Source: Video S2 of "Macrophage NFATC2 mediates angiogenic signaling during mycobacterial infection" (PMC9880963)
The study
The authors infect zebrafish larvae with Mycobacterium marinum, a natural fish pathogen related to the tuberculosis bacterium, and ask how host macrophages and blood vessels respond where granulomas (clusters of immune cells around bacteria) form.

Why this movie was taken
It is part of the basic description of infection in otherwise unmanipulated larvae. About 50–150 bacteria were injected into the trunk at 2 days post fertilization. The larva carries kdrl:eGFP, marking vasculature (yellow), and irg1:tdTomato, marking macrophages (red); the bacteria express eBFP2 (blue). Red and blue overlap looks pink or magenta. Single panel. The vessels between the body segments normally have a highly regular pattern. The printed clock runs from 64 to 97 h, apparently hours post infection, over 45 frames (about 45 min apart if evenly spaced; interval not stated). Scale bar 50 µm.

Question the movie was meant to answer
What do the vessels, macrophages and bacteria at the infection site do over this period, and how are they related in space and time?

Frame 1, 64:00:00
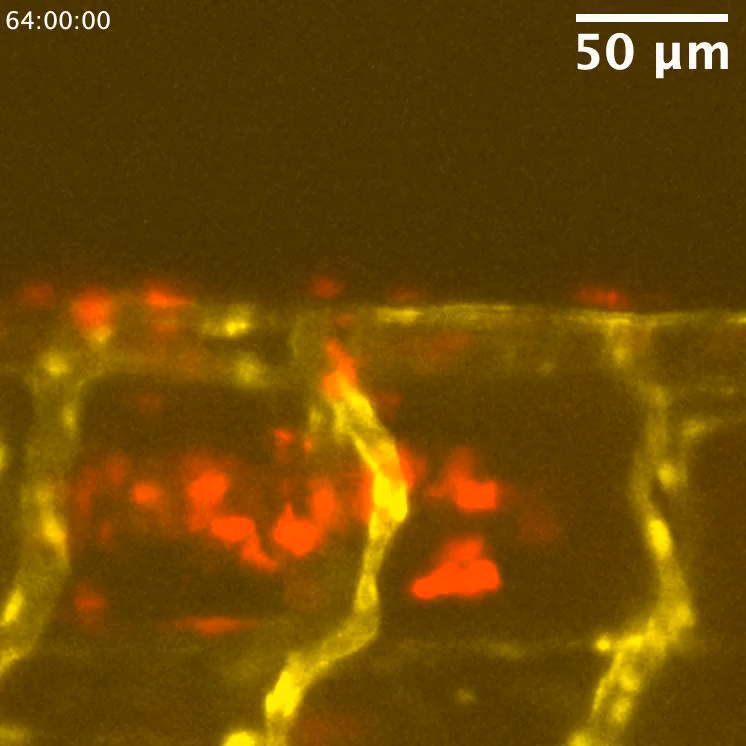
This is the trunk of a larva nearly five days old, where intersegmental vessels run through the muscle segments and join the dorsal longitudinal vessel along the back. These kdrl:eGFP-marked endothelial tubes normally repeat once per segment and carry blood to and from the muscle. Macrophages patrol between them, engulf bacteria and, in mycobacterial infection generally, gather into granulomas; in this same trunk model macrophages are needed for infection to induce *vegfaa* and vessel growth (PMC5362882). The movie can test whether vessels here change course or sprout where macrophages and bacteria collect.

At 64 h, macrophages have already gathered: about ten irg1:tdTomato-positive cells or clumps lie in the muscle on both sides of the middle vessel, some overlapping it, while few lie near the vessel of the next segment. They form loose groups rather than one compact granuloma. The eBFP2 channel is completely empty here, without even background, so it was probably not recorded at this time point. Bacterial load cannot be judged, and infection as the cause of this gathering is inferred.

The basic vessel ladder persists, with three intersegmental vessels. The middle one bends and is brightest beside the macrophages, and its dorsal junction is faint. Its bend could simply follow the chevron-shaped segment boundary, as its neighbour's does, and I see no clear ectopic sprout on it yet. The next segment's vessel already carries a thin lateral branch and a short spur along the horizontal muscle partition, so side branches alone do not prove a response to infection.

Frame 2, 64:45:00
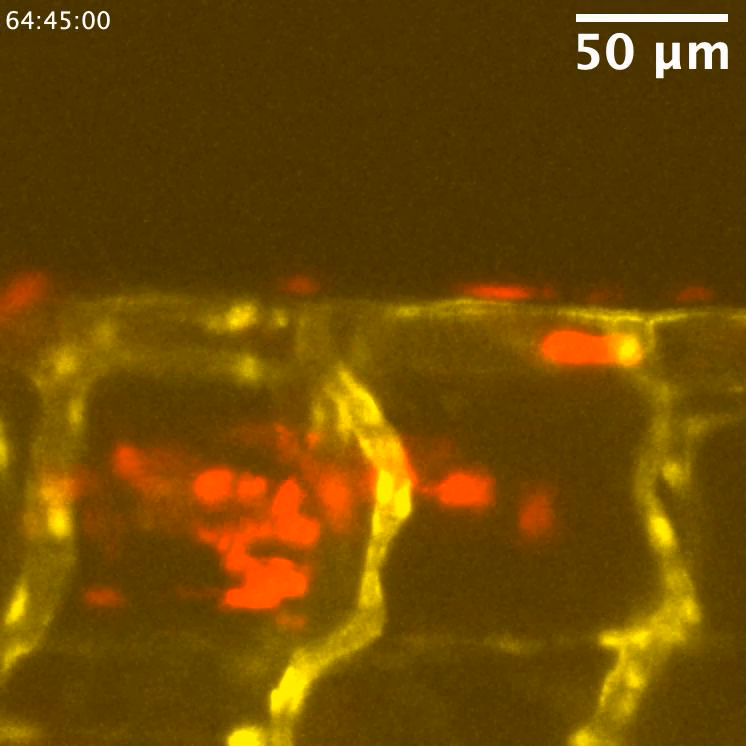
Macrophages are redistributing much faster than the vessels are changing. Beside the middle intersegmental vessel, the irg1:tdTomato-positive cells on one flank have drawn into a denser, partly continuous group. On the opposite flank, the large lower clump has left. Another macrophage, stretched to nearly 30 µm, now overlaps the dorsal vessel beside the next segment's junction. It fits between the vessel's two bright edges, so it could be inside the vessel or lying over it. The departed cells could have joined either place: distances of roughly 60–85 µm would need under 2 µm/min, a plausible macrophage speed, but 45 minutes between frames is too long to trace identities.

Not all cells are leaving: one stays next to the vessel bend, with a thin extension reaching toward it. This mix of retention and roaming suggests a local cue, probably bacteria or signals from infected cells, though the eBFP2 channel is again empty and cannot show them.

The endothelium keeps its course and its bright patches at the bend, with no new sprout. The macrophage that overlapped the vessel's upper end has gone, leaving that segment intact, so their contact was transient.

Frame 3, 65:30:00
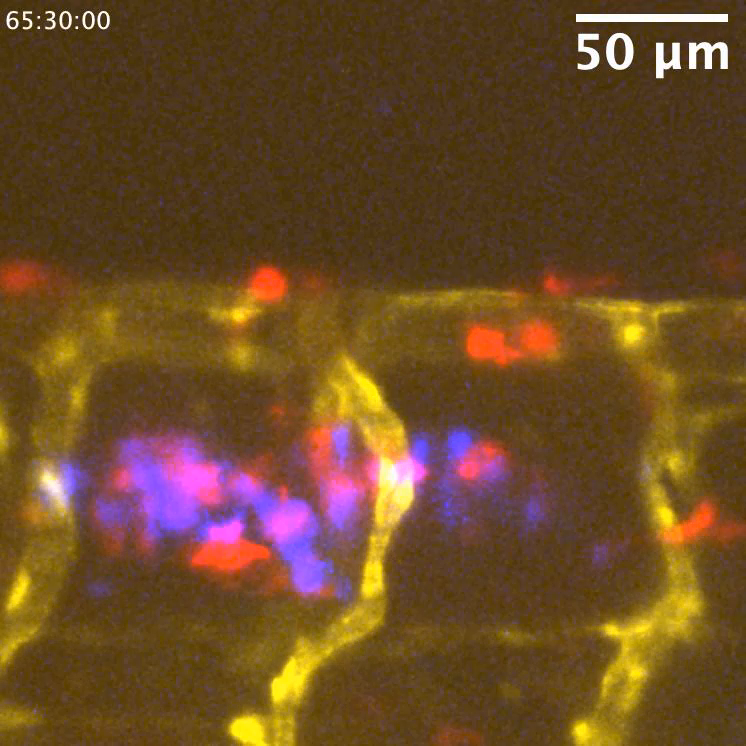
The macrophage gathering now proves to be an infection focus: eBFP2-marked bacteria fill much of the segment, from one intersegmental vessel to the bend of the middle one, and continue in patches to about 40 µm beyond it, with isolated specks farther still. The bacterial signal appears everywhere at once, along with a bluer background, so this channel was simply not recorded in the two earlier frames. *M. marinum* takes hours to divide and could not grow this much in 45 minutes, so these bacteria were almost certainly already there when the macrophages were gathering.

Many bacteria coincide with irg1:tdTomato, consistent with infected macrophages, but by area this is only about a quarter of the bacterial signal. The rest may be extracellular, in dying or unlabelled cells, or at another depth. Macrophages with no detectable bacteria flatten against the cluster's lower edge, overlap the dorsal vessel and lie along the next segment's vessel, suggesting that uninfected cells still patrol.

Bacterial and macrophage signals overlap the middle vessel's bend, but its endothelium keeps its course, with no clear sprout.

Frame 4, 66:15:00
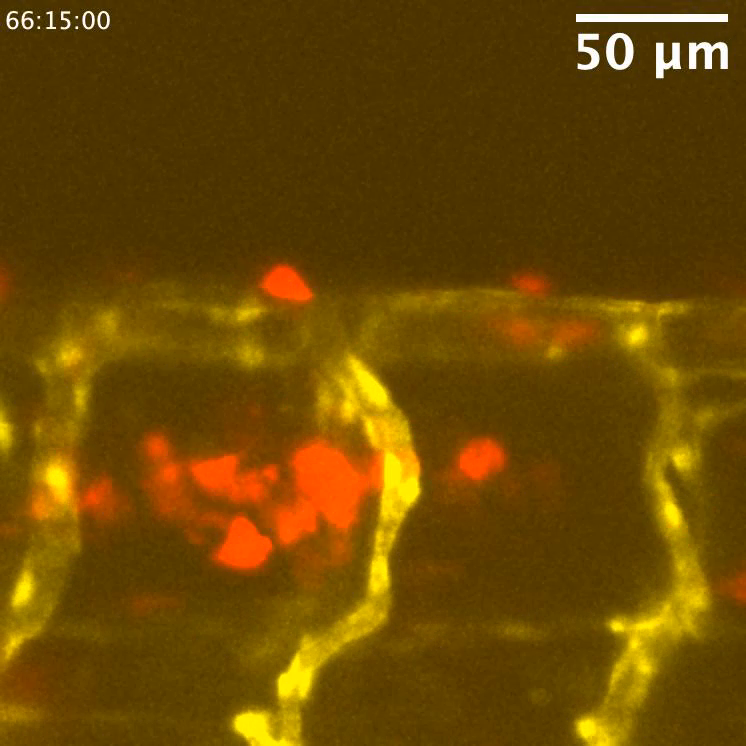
Macrophages are packing against the middle intersegmental vessel. The thin, patchy irg1:tdTomato signal beside its bend has become a solid mass about 25 by 30 µm that touches the endothelium. This is bigger than most single macrophages, so it is probably several cells pressed together, drawn from the neighbouring infected area or from another depth. Other macrophages remain in separate clumps across the segment, so the focus is tightening on one side rather than forming one compact granuloma.

The macrophage flattened on the lower edge has contracted into a wedge pointing into the focus, perhaps probing infected cells or debris. The one on the next segment's vessel has left its earlier contact site, so patrolling continues.

The bacteria have not been cleared: all eBFP2 vanished along with the bluish background, which again fits a missing channel. The vessel keeps its course without a clear sprout, so macrophage contact has not visibly remodelled it within 45 minutes.

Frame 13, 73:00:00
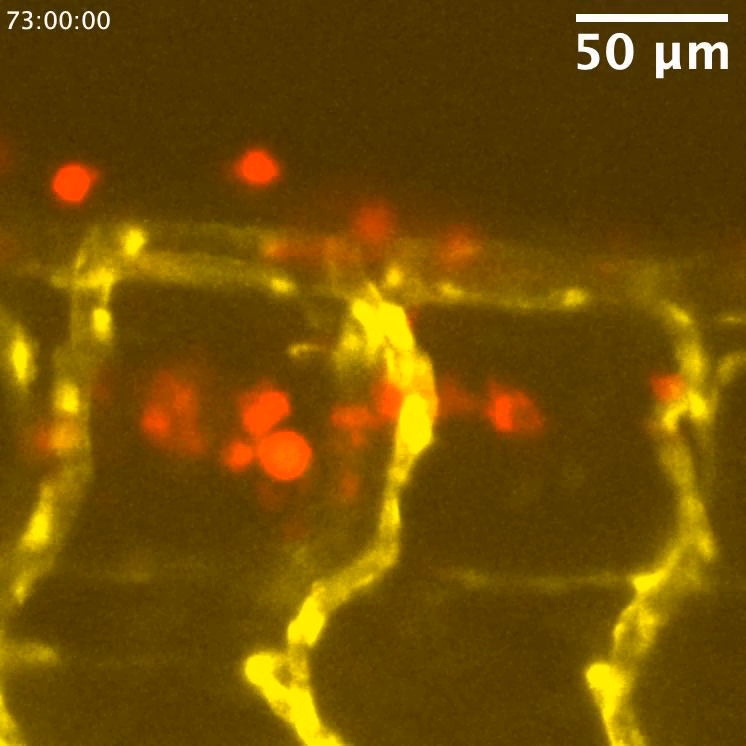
The endothelium may be starting to sprout: a thin kdrl:eGFP-positive process, with a hooked tip, now reaches about 15 µm from the upper middle intersegmental vessel over the infected segment. It began as a barely visible speck at 66:15–67:00, was distinct by 67:45, and has since become brighter and more hooked. Its far end stayed roughly 13–17 µm from the vessel throughout, so it filled in more than it advanced. VEGF from infected macrophages is a plausible cue, since macrophages are needed for infection to induce *vegfaa* in this model (PMC5362882), but that is untested here. Its link to the vessel is faint, and a focus shift, which may also explain the clearer dorsal junction as the trunk drifted, could have exposed an existing branch.

The macrophage mass beside the bend has dispersed, so my earlier "tightening" was transient. The irg1:tdTomato area in the focus has also fallen by roughly 40% since 66:15, through departure, death or reporter dimming. Rounded cells remain, including one about 18 µm wide that coincided with eBFP2 at 72:15, consistent with heavy bacterial loading. A smaller macrophage now lies against the bend where bacteria also overlap, so vessel contact persists. Bacteria still filled the focus and flanked the vessel, so they have not been cleared. Other macrophages patrol the dorsal vessel and the fin fold above it.

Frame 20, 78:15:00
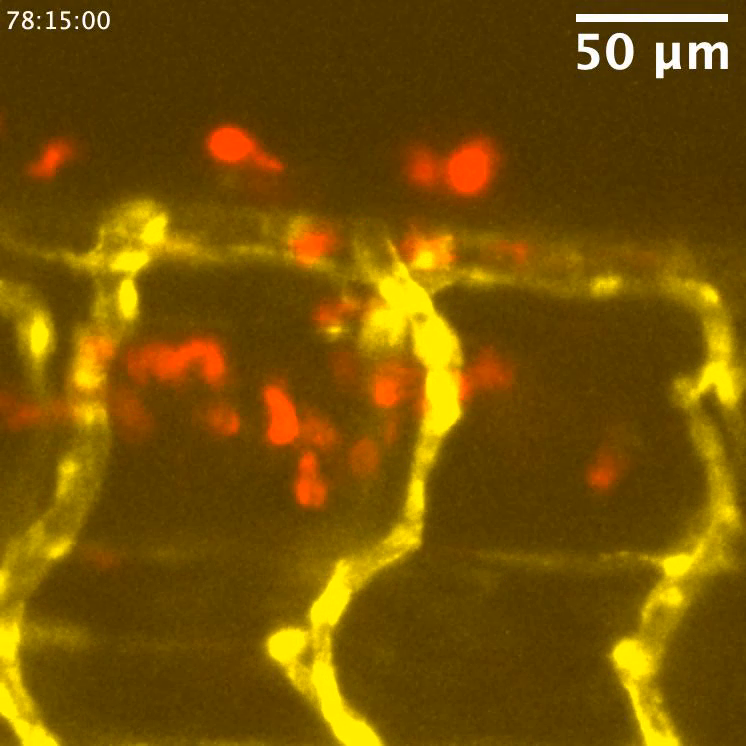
The endothelium on both sides of the infected segment is probing, though no new vessel has formed. The middle vessel's thin kdrl:eGFP process has now persisted for more than ten hours, so it is not a fleeting filopodium, but it has not clearly lengthened or moved toward the bacteria. By now only a short piece is clear, beside a macrophage newly arrived at its tip. From about 76:00 a second, very faint process, roughly 15 µm long at first, leaves the far-side vessel at the same level and points toward it. The infected-side flank of the upper middle vessel has become broader and brushier, with short projections. This suggests local endothelial activation, perhaps by macrophage-derived VEGF, although out-of-focus vessel wall could add to it.

Bacteria remain uncontrolled: at 76:45 eBFP2 filled the segment, overlapped both bordering vessels and reached about 50 µm beyond the middle one, partly within macrophages that may have carried them there. Their area was about 1.5 times that at 65:30, and only about a seventh of it overlapped irg1:tdTomato, which fits macrophage death or extracellular growth but proves neither.

The large rounded, heavily loaded macrophage held its shape until 73:45, then dimmed; by 75:15 only small tdTomato pieces lay in its place. That could be its death and the release of bacteria, or its movement out of focus. From 73:45 to 76:00 another macrophage, eBFP2-positive at 74:30, pressed against the middle vessel just above the bend and then left, while dorsal macrophages keep patrolling.

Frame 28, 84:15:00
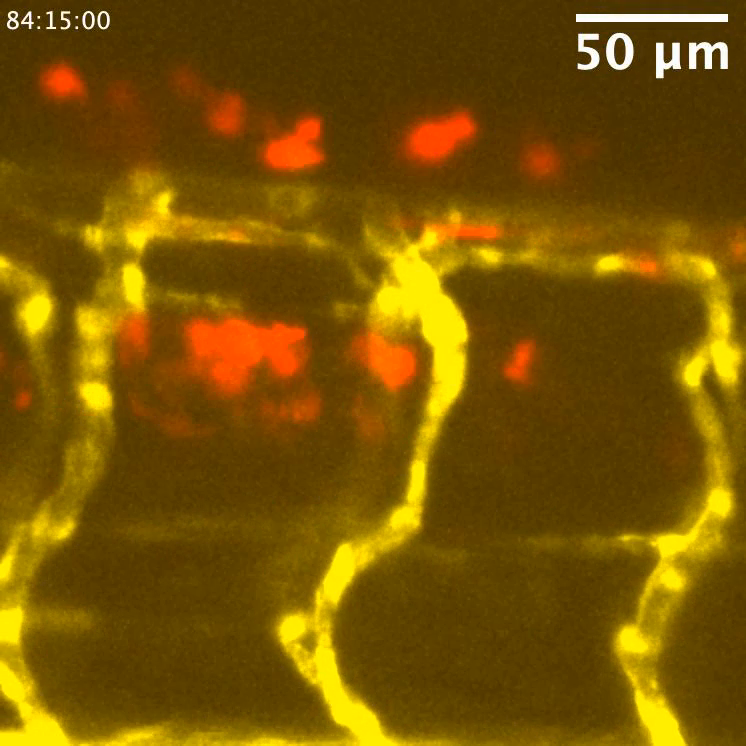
The endothelium is now responding more clearly from both sides of the infection. The far-side vessel's kdrl:eGFP process, only a faint stub at 76–78 h, became visible from its base outward and reached about 28 µm by 80:30, roughly 3 µm/h if this is true outgrowth. It points toward the shorter process from the middle vessel. They run just above the bacterial mass with a gap of about 30 µm, so this resembles early ectopic sprouting rather than mere probing. Shared VEGF from infected macrophages is a likely cue. Neither process has advanced clearly since 80:30, however, and tissue drift with a focus change could have exposed existing branches.

Scattered macrophages have merged into a cluster about 40 µm wide beneath these processes, while another stays against the middle vessel's bend. Both areas coincided with eBFP2 at 83:30, consistent with infected cells. Bacteria still filled the segment and lay beyond the middle vessel, with much of the lower mass lacking irg1:tdTomato, so the clustering has neither enclosed nor cleared them.

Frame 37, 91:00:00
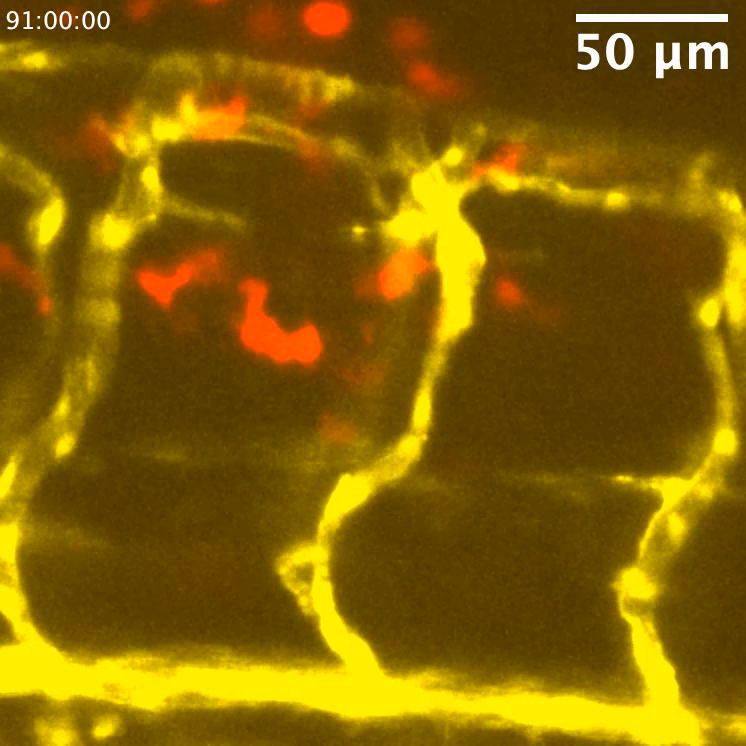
The endothelial sprouts have persisted but stalled. The far-side kdrl:eGFP process is joined more sharply to its vessel, but still about 30 µm long. The middle vessel's process is a thin thread with a bright bead at its tip, extending from a thick endothelial bulge. The gap between them is no smaller, roughly 32–35 µm. At 86:30 and again around 90:15 a very faint filament reached about 10 µm from the bead into the gap, so the tip is still exploring even though the main processes do not advance. Developing zebrafish intersegmental sprouts could probably have crossed the gap in nearly seven hours, so these may lack a strong directional cue or be stable side branches; they have not joined.

Macrophages are much more dynamic. The 40 µm cluster has broken up into separate bodies, including an elongated one deeper in the focus, while one stays beside the middle vessel. Both areas overlapped eBFP2 at 90:15. Bacteria then still filled the segment and extended about 60 µm past the middle vessel, mostly without irg1:tdTomato. Infection thus remains uncontained, although VEGF's role in the vessel changes is untested here.

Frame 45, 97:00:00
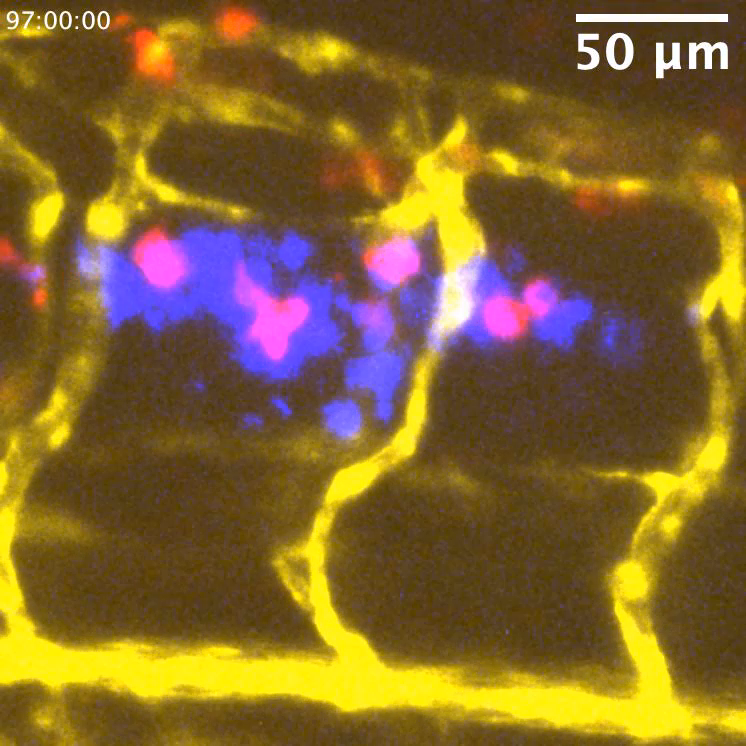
The two endothelial side branches now seem to be reaching each other. From about 94:45 fine kdrl:eGFP filaments extend from both tips into the gap, and at 96:15–97:00 a very faint, slightly sagging thread appears to span most or all of the roughly 30 µm between them; no such thread was visible across the gap at 80–85 h. The far-side process has also about doubled in brightness since 91 h, while neighbouring vessels changed little, and its base and that of the middle vessel's process are broad and tapered. This suggests stabilised ectopic sprouts linking through thin filopodia-like extensions, the step that usually comes before anastomosis. The thread is weakest at its centre, no lumen or flow is shown, and focus could explain some of the sharpening. "Stalled" described the main processes but not what their tips were doing.

Macrophages keep reshaping within a largely fixed eBFP2 mass. One stays tucked beside the middle vessel, while others now occupy the bacterial patch beyond it, where only a small, dim cell lay at 91 h. Their strong eBFP2 overlap suggests infected cells. Still, only about a fifth of the bacterial area overlaps irg1:tdTomato, so infection remains uncontained. The facing pair is the only new connection seen forming over bacteria, consistent with local pro-angiogenic signalling, but the less infected neighbour has side branches of its own, and proximity cannot prove macrophages are the source.

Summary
Infected tissue kept attracting macrophages, while the neighbouring endothelium responded more slowly. From 64 h, irg1:tdTomato macrophages occupied the segment beside the middle intersegmental vessel, repeatedly clustering, dispersing and touching the vessel. They never settled into a compact, enclosing granuloma. Their area in the focus fell by more than half, from about 1,600 µm² at 64–68 h to 500–700 µm² at 74:30–76 h, then recovered only partly to about 1,050 µm². eBFP2-marked bacteria were already extensive at 65:30; their channel was recorded only in every third frame, so their absence elsewhere means nothing. Bacterial area rose about 1.8-fold by 97 h, most of it before 86 h, and the mass became more continuous while its edge past the middle vessel moved only from about 42 to 53 µm.

The vessels kept their basic ladder. A short kdrl:eGFP process was distinct on the middle vessel by 67:45, and another emerged faintly from the far-side vessel at 76:00, reaching nearly 30 µm by 80:30. They then changed little in length, but the far-side one brightened, both bases broadened, and from 94:45 fine filaments grew from both tips until a faint thread seemed to span the gap at 96–97 h. In this infection model macrophages are needed for *vegfaa* induction and vascularisation (PMC5362882), which probably drives this sprouting. The whole trunk shifts by tens of micrometres during the movie, and movement or focus could exaggerate the changes.

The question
Bacteria persist and spread, macrophages gather dynamically among them without clearing them, and two bordering vessels form side branches facing each other along the mass's dorsal edge and begin to link. The movie answers this partly. The 65:30 and 97 h frames best show bacterial-macrophage overlap; 73, 80:30 and 96:15–97 h show the sprouts and the thread. Macrophages and bacteria precede the clear sprouts, consistent with local induction.

Causation, lumen, flow and completed joining are not shown, and there is no uninfected trunk for comparison. Side branches also exist away from the densest infection: the less infected neighbour has a thin lateral branch and a spur along the horizontal muscle partition from 64 h, and the middle vessel has a small ventral loop. Only the facing pair newly appears over bacteria.

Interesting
1. Only about 13–18% of bacterial area overlaps irg1:tdTomato from 74:30 onward, against 27–36% at 65:30–67:45. One heavily loaded round macrophage was intact at 73:45 and reduced to small pieces by 75:15, as if it died and released bacteria; in other work such necrosis frees mycobacteria to grow faster (PMC4509513). But irg1 reporters label macrophages only when activated (PMC4596833), so the reporter could also have dimmed, and other cells could hold bacteria. Confidence: moderate for the change, low for the cause. Test with a constitutive macrophage reporter, a death dye and frequent bacterial imaging.

2. The sprouts skirt the bacterial mass rather than entering it, and their tips explore with fine filaments while the main processes stand still. A VEGF source near the edge, a repellent core or muscle boundaries could guide them, and VEGF may not suffice: *cxcr4b* mutants induce *vegfaa* yet vascularise granulomas poorly (PMC5362882). Confidence: moderate for position, low for mechanism. Test with VEGF and hypoxia reporters, VEGF-receptor and CXCR4 inhibition and macrophage depletion, with flow imaging to check connection.

3. Macrophages recurrently occupy the middle vessel's bend while others roam. This may be a perivascular niche that retains infected cells or admits recruits, although successive visitors could look like one resident. Confidence: moderate for occupancy. Photoconvert individual macrophages and image every few minutes, comparing uninfected bends.

